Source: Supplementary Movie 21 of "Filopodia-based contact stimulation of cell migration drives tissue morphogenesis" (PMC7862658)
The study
The authors culture pupal testes of Drosophila outside the animal and film the nascent muscle cells (myotubes) on the testis surface, using drugs, RNAi and laser ablation to ask how the cells move as a group.

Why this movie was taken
It tests the role of myosin II contractility. Four testes are shown side by side, labelled left to right: Rok inhibitor Y27632 (10 µM; Rok is a kinase that activates myosin II), Blebbistatin (myosin II inhibitor; the methods list the para-nitro form, 10 µM), sqh RNAi (myosin II regulatory light chain) and zip RNAi (myosin II heavy chain). RNAi is driven in the myotubes with mef2-Gal4. There is no untreated control panel. The grey signal is LifeAct-EGFP, which marks F-actin (stated for the Y27632 and RNAi conditions, presumed for Blebbistatin). Testes were taken 33 h after puparium formation. Spinning disc z-stacks were taken every 5 min; the printed clock runs 0 to 420 min. Scale bar 50 µm.

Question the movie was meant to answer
How do the position and shape of the myotubes, and the arrangement of the cell sheet, change over 7 h when myosin II activity is reduced in these four ways?

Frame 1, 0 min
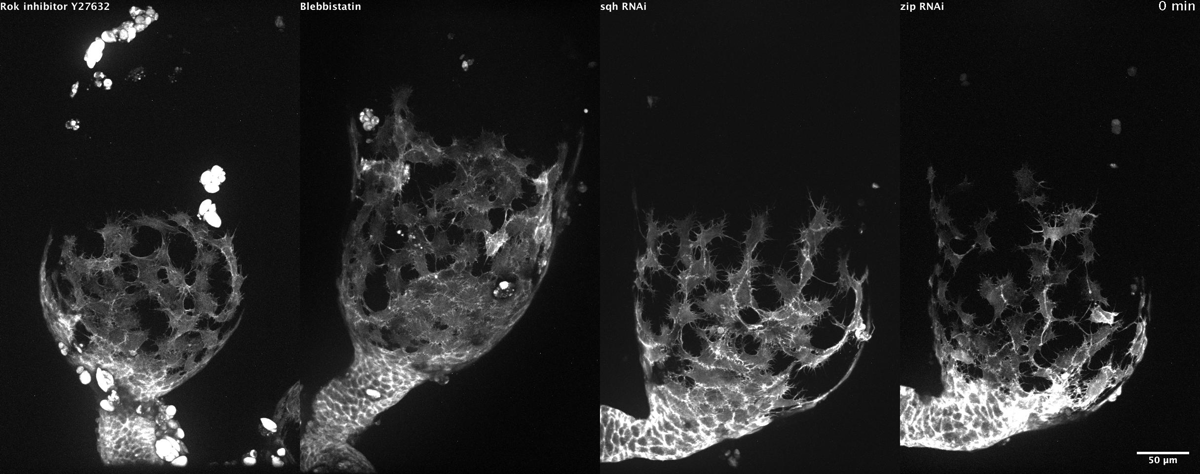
The nascent myotubes are crawling as a connected sheet from the genital-disc end over the surface of the pupal testis, which is unlabelled and so appears dark beneath them. In normal development these multinucleate cells spread toward the far tip and go on to form the testis's muscle coat. Actin-rich protrusions explore and adhere to the substrate, cell contacts hold the group together, and myosin II can put actin under tension, which could retract cell edges and close gaps. The experiment weakens that tension, either by drug or by depleting a myosin subunit.

Migration is already under way in all four testes. Cells remain tightly packed, with strong cortical F-actin, in the duct-like base and at the testis entrance, whereas farther out they are flattened and separated by gaps. Fine, filopodia-like spikes line the front and also point into gaps. In the Y27632 testis, smooth, inward-curved edges border several gaps, suggesting that some tension remains or that the drug has had little time to act. The sqh and zip RNAi cells form sparser, spikier networks joined by thin bridges, perhaps because depletion began before filming. The Blebbistatin sheet is denser and more advanced, but starting stage may differ, and there is no control for comparison.

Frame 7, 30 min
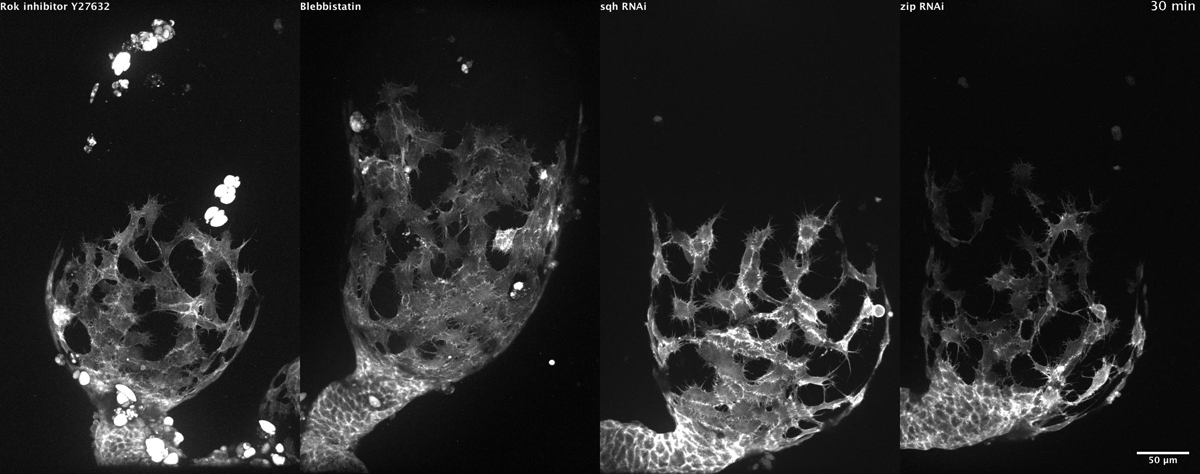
The sheets are being rearranged more than they are advancing: in three of the four testes the myotubes stay linked while the spaces between them widen, as expected if protrusion and crawling continue but contraction closes gaps poorly. In the Y27632 testis, a cluster of front cells pushes forward by roughly 15 µm while gaps behind it merge or stretch into large ovals. The zip RNAi front barely moves, and the sqh front holds its place while its testis slips back by roughly 10-15 µm, so it probably gains about that much over the surface. In both, gaps grow rounder and the cells between them narrow into strands and thin tethers, still bearing spikes. The Blebbistatin front creeps forward by roughly 10 µm, but its sheet stays about as dense, with only local enlargement of holes behind the front.

Smooth, concave gap edges now appear in the RNAi testes too, so residual tension, perhaps from incomplete depletion, is more likely than late drug action alone. Gap opening itself is not abnormal: untreated testes in the same study (Supplementary Movie 1) also show individual gaps.

An actin-dense Blebbistatin cell shortens and loses a tether, and one cell at the sqh sheet's side rounds up, possibly detaching or dying. The zip signal drops everywhere within 5 min, so this is probably bleaching or an imaging change rather than actin loss.

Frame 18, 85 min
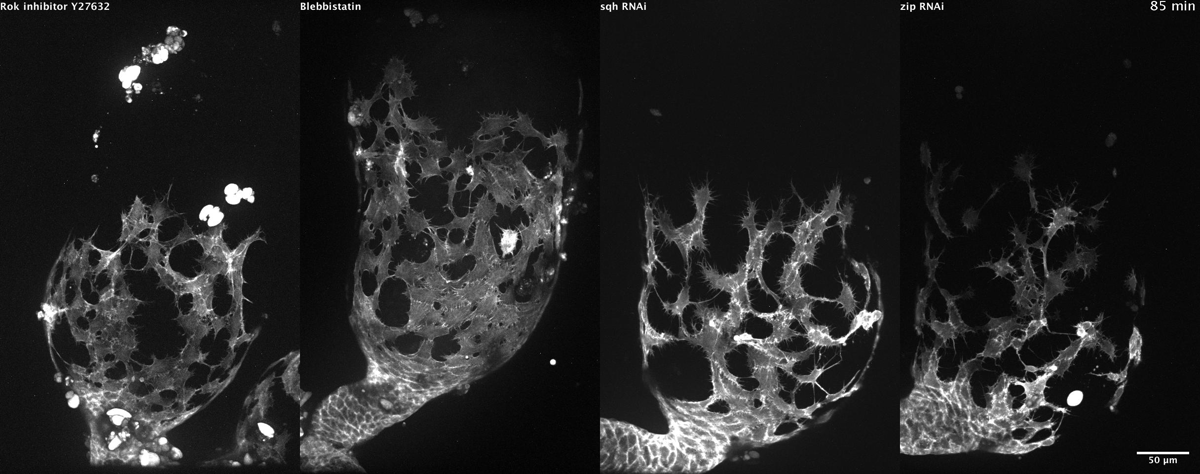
The myotubes keep crawling but fail to stay packed, so the sheets become nets of cell chains. The Blebbistatin front gains roughly 15-20 µm as small rounded holes begin to perforate its dense interior, many in number but still little in area. The sqh RNAi front now moves by a similar amount, its cells lining up in spiky columns while a gap near the entrance widens. Protrusion and adhesion can therefore still drive advance, with weak contraction probably letting cells be stretched apart rather than drawn together.

The Y27632 front holds its place while its entrance end shifts back by roughly 15-20 µm, so the sheet lengthens as a large central void opens. Yet the big oval gap near its front shrinks and rounds up, mostly by 50 min. Gap closure is thus not abolished, whether through residual tension or cells crawling inward.

Cells are also being lost. The actin-dense Blebbistatin cell contracts by about 40 min into a compact body ringed by empty space. In the zip RNAi testis, a side cell brightens, shortens and rounds up as neighbouring links are lost, leaving side cells cut off from the main network. Either may be dying or detaching. The rounded sqh cell instead ends in a bright clump still attached to its neighbours.

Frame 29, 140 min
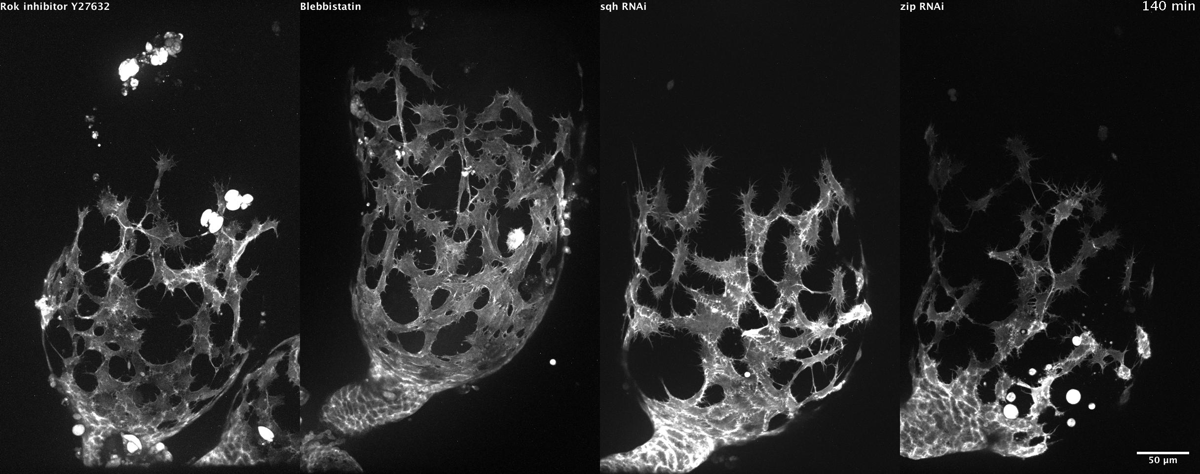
The myotubes now string out as they advance, with leading cells drawing away from those behind. In the Y27632 testis, one spiky front cell pushes out by roughly 35-40 µm, steadily from about 95 min, trailing a narrow strand to the cell behind. In the Blebbistatin testis, a pair of leaders moves ahead of a separate, slender cell that elongates into a straight strand behind them, as gaps spread through the denser sheet back toward the entrance. This fits continued protrusion with weak rear retraction and poor cell-to-cell pulling, though strong adhesion could also stretch the cells.

The sqh RNAi columns lengthen by about 15-30 µm at the front, while the entrance gap stays open. A central cell there flattens into a broad, spiky sheet, so spreading remains effective. The zip RNAi front advances by roughly 15-20 µm, close to the sqh range, mainly through loosely tethered leaders along one side and near the middle.

Near the zip entrance, bright spheres multiply from about 105 min beside shrinking, intensely labelled cells, probably fragments of dying cells; this damage may contribute to that network's thinning. The bright sqh clump inside the sheet also seems to shed one sphere, and a Y27632 cell behind the front brightens and rounds up from about 125 min.

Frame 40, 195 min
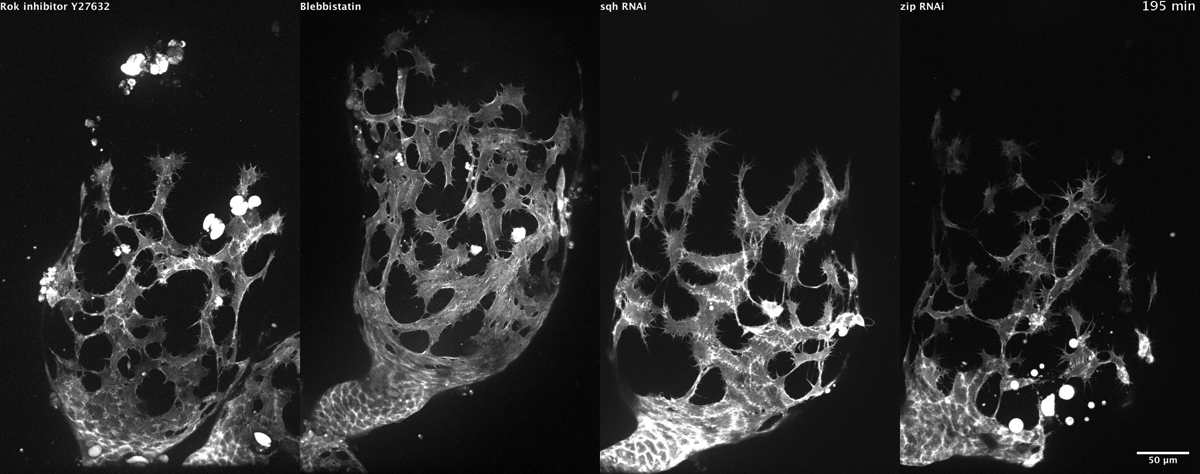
The myotubes now mostly reorganise behind a slowing front. In the Y27632 testis, the leader is drawn out to a thin needle, gaining about 15-20 µm by 180 min, but has pulled back by 195 min onto a spiky follower that crawled up behind it, so net advance is almost nil. Tension or elastic recoil can therefore still shorten a stretched cell. Two neighbouring cells extend forward. Farther back, actin-rich cells stretch sideways into an arch over the merging central void. Its smooth, concave edge fits residual tension, though adhesion at both ends could shape it too.

The Blebbistatin front slows, and from about 180 min its leaders lose most of their contact with the slender cell behind. Nearer the entrance, elongated cells align into compact bands in which small slits vanish, but the larger gaps between the bands grow, so the sheet opens overall. The sqh leader still gains roughly 15-20 µm, and central cells knit together beside the persistent entrance gap.

Cell loss continues: rounded or fragmenting cells appear in the Y27632, Blebbistatin and sqh sheets. Near the zip entrance, an intensely labelled strand collapses into a compact body and spheres, probably dying cells, severing links to the outer network. That break cannot be attributed to weak contraction alone.

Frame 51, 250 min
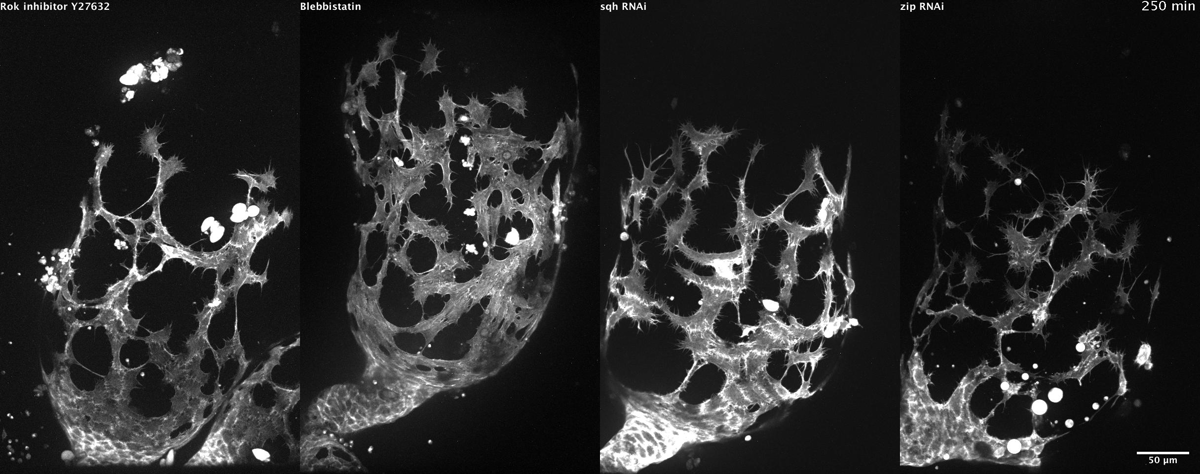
The myotubes are now losing connections faster than they gain ground. In the Blebbistatin testis, the transverse chain behind the front breaks by about 215-225 min, widening the space below leaders that had already become barely tethered. These spiky cells keep their protrusions but make little net progress, so spreading outlasts the contacts holding the group together. Separation is not always final: two of them touch again end to end by 250 min. Nearer the entrance, elongated cells stay packed in bands, while gaps farther out merge.

The Y27632 front cell resumes advancing, by roughly 25-30 µm, as its trailing strands thin and the spaces behind enlarge. This again fits crawling with weak pull on followers, though cell loss could contribute. The sqh front nearly stalls and its leader broadens sideways; jagged, actin-rich contacts still join cells near the entrance.

Death probably continues. The bright sqh clump compacts and loses its attachments by about 215 min, while a cell in a nearby arch brightens and thickens, perhaps the next to fail or a locally contracting cell. Behind the barely moving zip front, one spiky cell appears to collapse into a small sphere by about 205 min.

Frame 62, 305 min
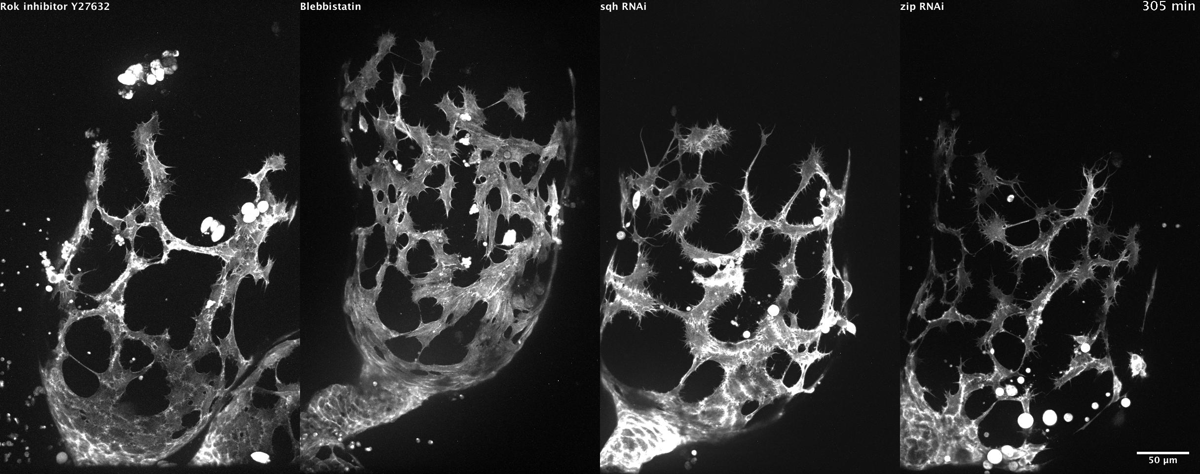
The myotubes keep feeding cells forward along existing chains while side links thin, so each sheet is drawn into fewer, longer columns. In the Y27632 testis the leader gains roughly 15 µm and the strand behind it thickens into a spiky column, probably because followers crawl up it. Meanwhile the arch over the central void narrows to a smooth, actin-rich cable as the void enlarges, fitting residual tension, passive stretch, or both.

The Blebbistatin front is almost static. One pair of leaders has joined the side cells as an end-to-end column, so contacts can still re-form, while other leaders hang on single thin tethers; behind them, gaps elongate and merge. One sqh leader extends forward as a thin process, and zip cells align into a narrow column with little net advance.

The bright sqh arch cell breaks into rounded pieces along the arch's underside between about 255 and 305 min, so it is probably dying. The cell just beneath it turns jagged and brightens from about 285 min, perhaps the next to fail. The detached clump nearby ends as a sphere, and spheres persist near the zip entrance, where cell loss still complicates interpretation.

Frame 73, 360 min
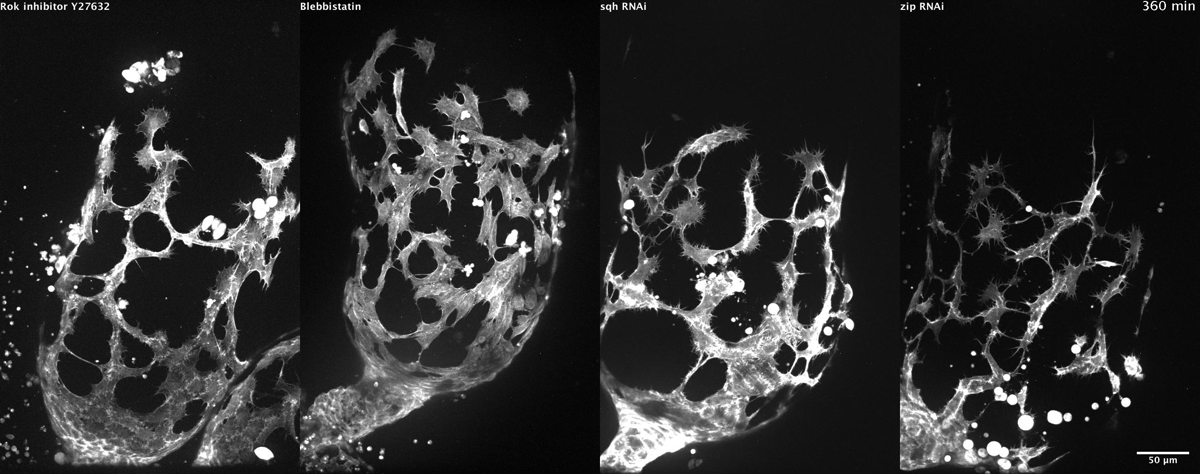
The myotubes keep exploring, but protrusion now adds little to overall advance, and cells extend or shorten largely on their own. One zip RNAi leader sends out a needle-like process of roughly 40 µm, mostly after 330 min, while the cells behind barely follow. A sqh RNAi leader does the opposite: its thin process shortens by about 20-25 µm into a blunter tip, so rear-directed retraction persists, probably through residual myosin or lost adhesion. Its neighbours stretch into a curved arm along the front.

In the Y27632 testis, the side column gains roughly 20 µm. Behind the nearly stalled leader, tethers and small gaps resolve into one rounded opening, while the actin-rich cable holds, now carrying a bright rounded body. The Blebbistatin leaders stay spiky but make no headway.

The jagged sqh cell beneath the arch breaks into a cluster of spheres between about 325 and 360 min, the second neighbouring cell to fragment there, so loss of one cell may expose or damage the next. A zip side cell also brightens and narrows into a compact spindle, perhaps failing next.

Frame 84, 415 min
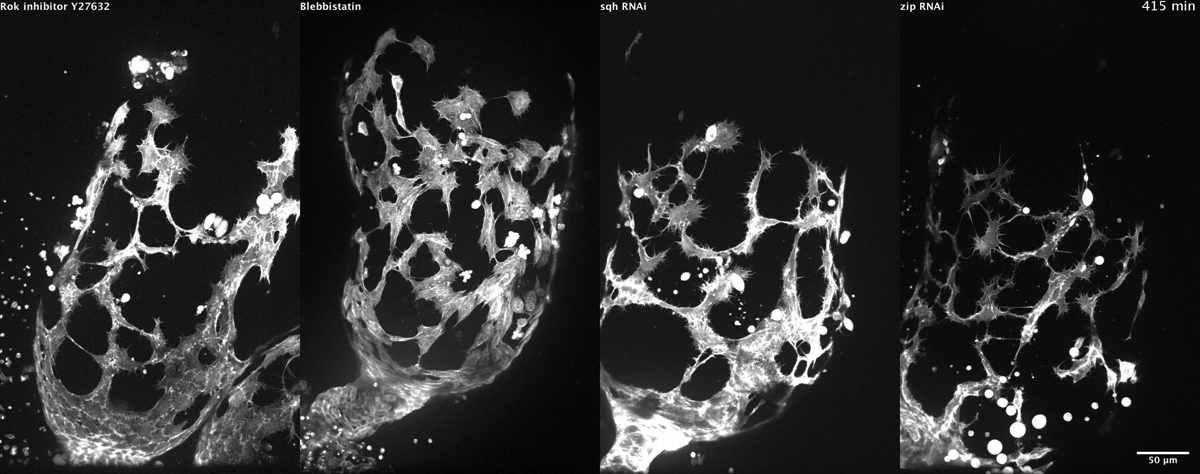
The myotubes end the movie still able to crawl but steadily losing neighbours. In the Y27632 testis, the side column advances by another 15-20 µm and a follower behind the leader spreads into a broad, spiky cell. The arched bridge linking these columns thins and parts by about 405-415 min, leaving a free end. Divergent crawling probably pulled it apart, although cell loss nearby could have weakened it. The actin-rich cable beside the void still spans it, but from about 400 min it thins and turns rough and beaded, so whatever tension or integrity kept it smooth is probably failing.

Other links go as cells fail. The zip RNAi leader thickens from about 380 min into a bright, rounded body with a beaded remnant of its needle ahead, so what I read as exploration may partly have been a cell already in trouble. The zip side spindle becomes a sphere, as suspected. The sqh RNAi front arm shortens as one cell brightens and rounds up beside a still-spreading neighbour.

The Blebbistatin network changes little. Across all four testes, protrusion outlasts cohesion, whereas untreated sheets filmed for as long in the same study (Supplementary Movie 1) fill most of their gaps. Even so, with this much death, reduced contractility cannot explain all of it.

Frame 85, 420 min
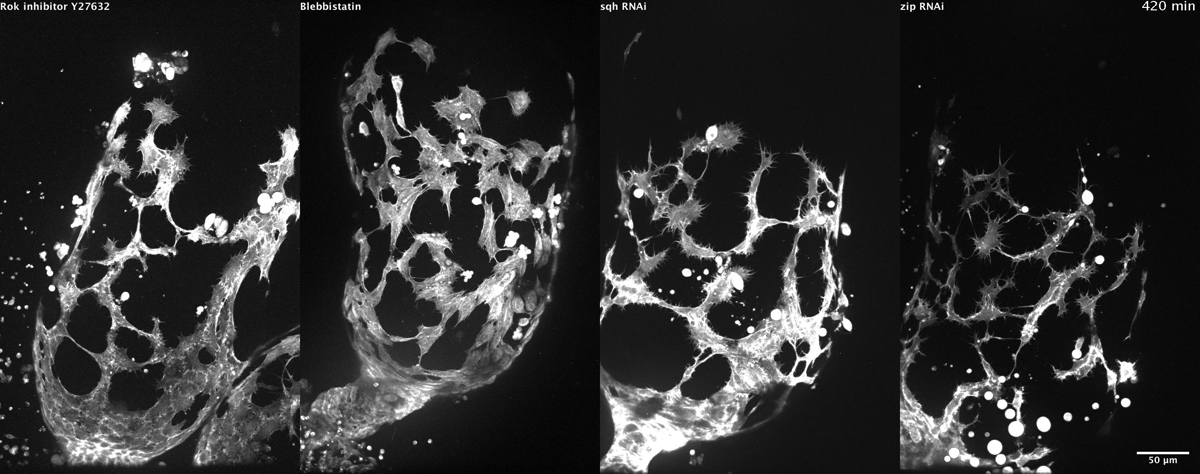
The myotube networks hold their architecture over these last 5 min: no front advances measurably, and no major gap opens or closes. Fine actin spikes still line the cells, while the thin sqh RNAi bridges and the smooth rim of the large gap near the entrance persist. Links therefore fail over tens of minutes or in rare breaks, not continuously. The bright bodies in the sqh and zip sheets stay compact, with no sign of respreading, as expected of dying cells.

Over the 7 h, all four testes kept protruding and crawling, to differing extents, but their sheets ended as perforated networks or columns with stranded or thinly tethered cells. Untreated testes in the same study (Supplementary Movie 1) do the reverse over the same time, closing most gaps into a near-continuous sheet. The shared outcome across two drugs and two subunit depletions therefore suggests that myosin II contractility helps keep myotubes together and gaps small more than it powers protrusion. This agrees with adult zip-depleted testes, whose muscle forms a broad-meshed net, and sqh-depleted ones, whose sheath has holes (PMC5769643). Residual myosin activity, cell death and the lack of a matched control on the same screen keep it a probable reading.

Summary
Nascent myotubes spread from the genital-disc end over the testis by extending actin-rich protrusions and adhering to the surface and to each other. Myosin II can tense their actin, retract edges and draw neighbours together; here it is inhibited or depleted.

At 0 min all four sheets were already migrating and already had gaps. By 85 min cells in the Y27632 and RNAi testes had stretched into strands around wider gaps, although one Y27632 gap shrank by about 50 min; the denser Blebbistatin sheet opened mainly after 140 min. From 85 to 250 min the Y27632, Blebbistatin and sqh RNAi fronts advanced unevenly; the zip RNAi front gained about 30 µm along one side but stalled near its middle by about 165 min. Blebbistatin leaders lost most contact with followers from about 180 min, and a few later rejoined. By 305-360 min most cells lay in chains and columns, and rounded or fragmenting cells had accumulated in all four testes. A Y27632 bridge parted at about 405-415 min, but columns there still crept forward. At 420 min spikes persisted on perforated networks.

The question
The movie answers this largely, with help from an untreated movie of the same study. Position: myotubes still move distally, roughly 110 µm in Y27632 (more relative to its receding entrance), 45-60 µm in Blebbistatin, 40-95 µm in sqh RNAi, and from about 15 µm near the middle to 50 µm along one side in zip RNAi. Shape: many cells become spiky and drawn into strands, though some spread broadly. Arrangement: sheets become open networks with isolated or tethered cells; gaps rise from about 23 to 39% of the sheet in Blebbistatin, 36 to 51% in sqh and 44 to 64% in zip RNAi, and also widen in Y27632. In Supplementary Movie 1, untreated sheets fill in instead, from about 44 to 14% and from 11 to 2%, while advancing on the order of 100 µm in the testis whose front can be followed.

Probably, then, myosin II supports cohesion and small gaps more than protrusion. Earlier fixed-tissue work found fewer myotubes on sqh-depleted pupal testes and a holed or net-like adult sheath after sqh or zip depletion, and inferred that migration needs myosin II (PMC5769643); any slowing cannot be judged here. One testis per condition, unequal starting stages, a control with different drivers and framing, unknown residual myosin and cell death limit attribution. A further testis in the study, followed around an isolated cell with no inhibitor label (Supplementary Movie 14), first closed its gaps, then reopened some and collected spheres after about 300 min, so late opening and death may partly reflect culture or imaging.

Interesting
1. Smooth, inward-curved gap rims persist in all four testes, and a Y27632 cable spans its void from about 305 min to the end, fraying after about 400 min. A Y27632 leader drawn to a needle by 180 min also pulls back by 195 min. Both probably reflect residual tension, but passive stretch and recoil are possible (moderate confidence). Cut the cables by laser, measure recoil, and image tagged Sqh across drug doses.

2. Cells brighten, compact and break into spheres, as in two neighbouring sqh cells at about 255-305 and 325-360 min and near the zip entrance. Death is likely; its cause is unknown. It could reflect myosin loss, lost contacts or phototoxicity, although para-nitroblebbistatin itself is reported to be non-phototoxic (PMC4886532). Use a caspase reporter, p35 expression and controls imaged at different light doses, then check whether blocking death preserves links.

3. The strand behind the Y27632 leader thickens by 305 min, and a follower spreads there by 415 min. Followers may use existing cells as tracks (tentative); the leader's strand could instead be shortening or gathering actin. Track nuclei with single-cell membrane labels, and ablate leaders or strands to see whether followers still advance.

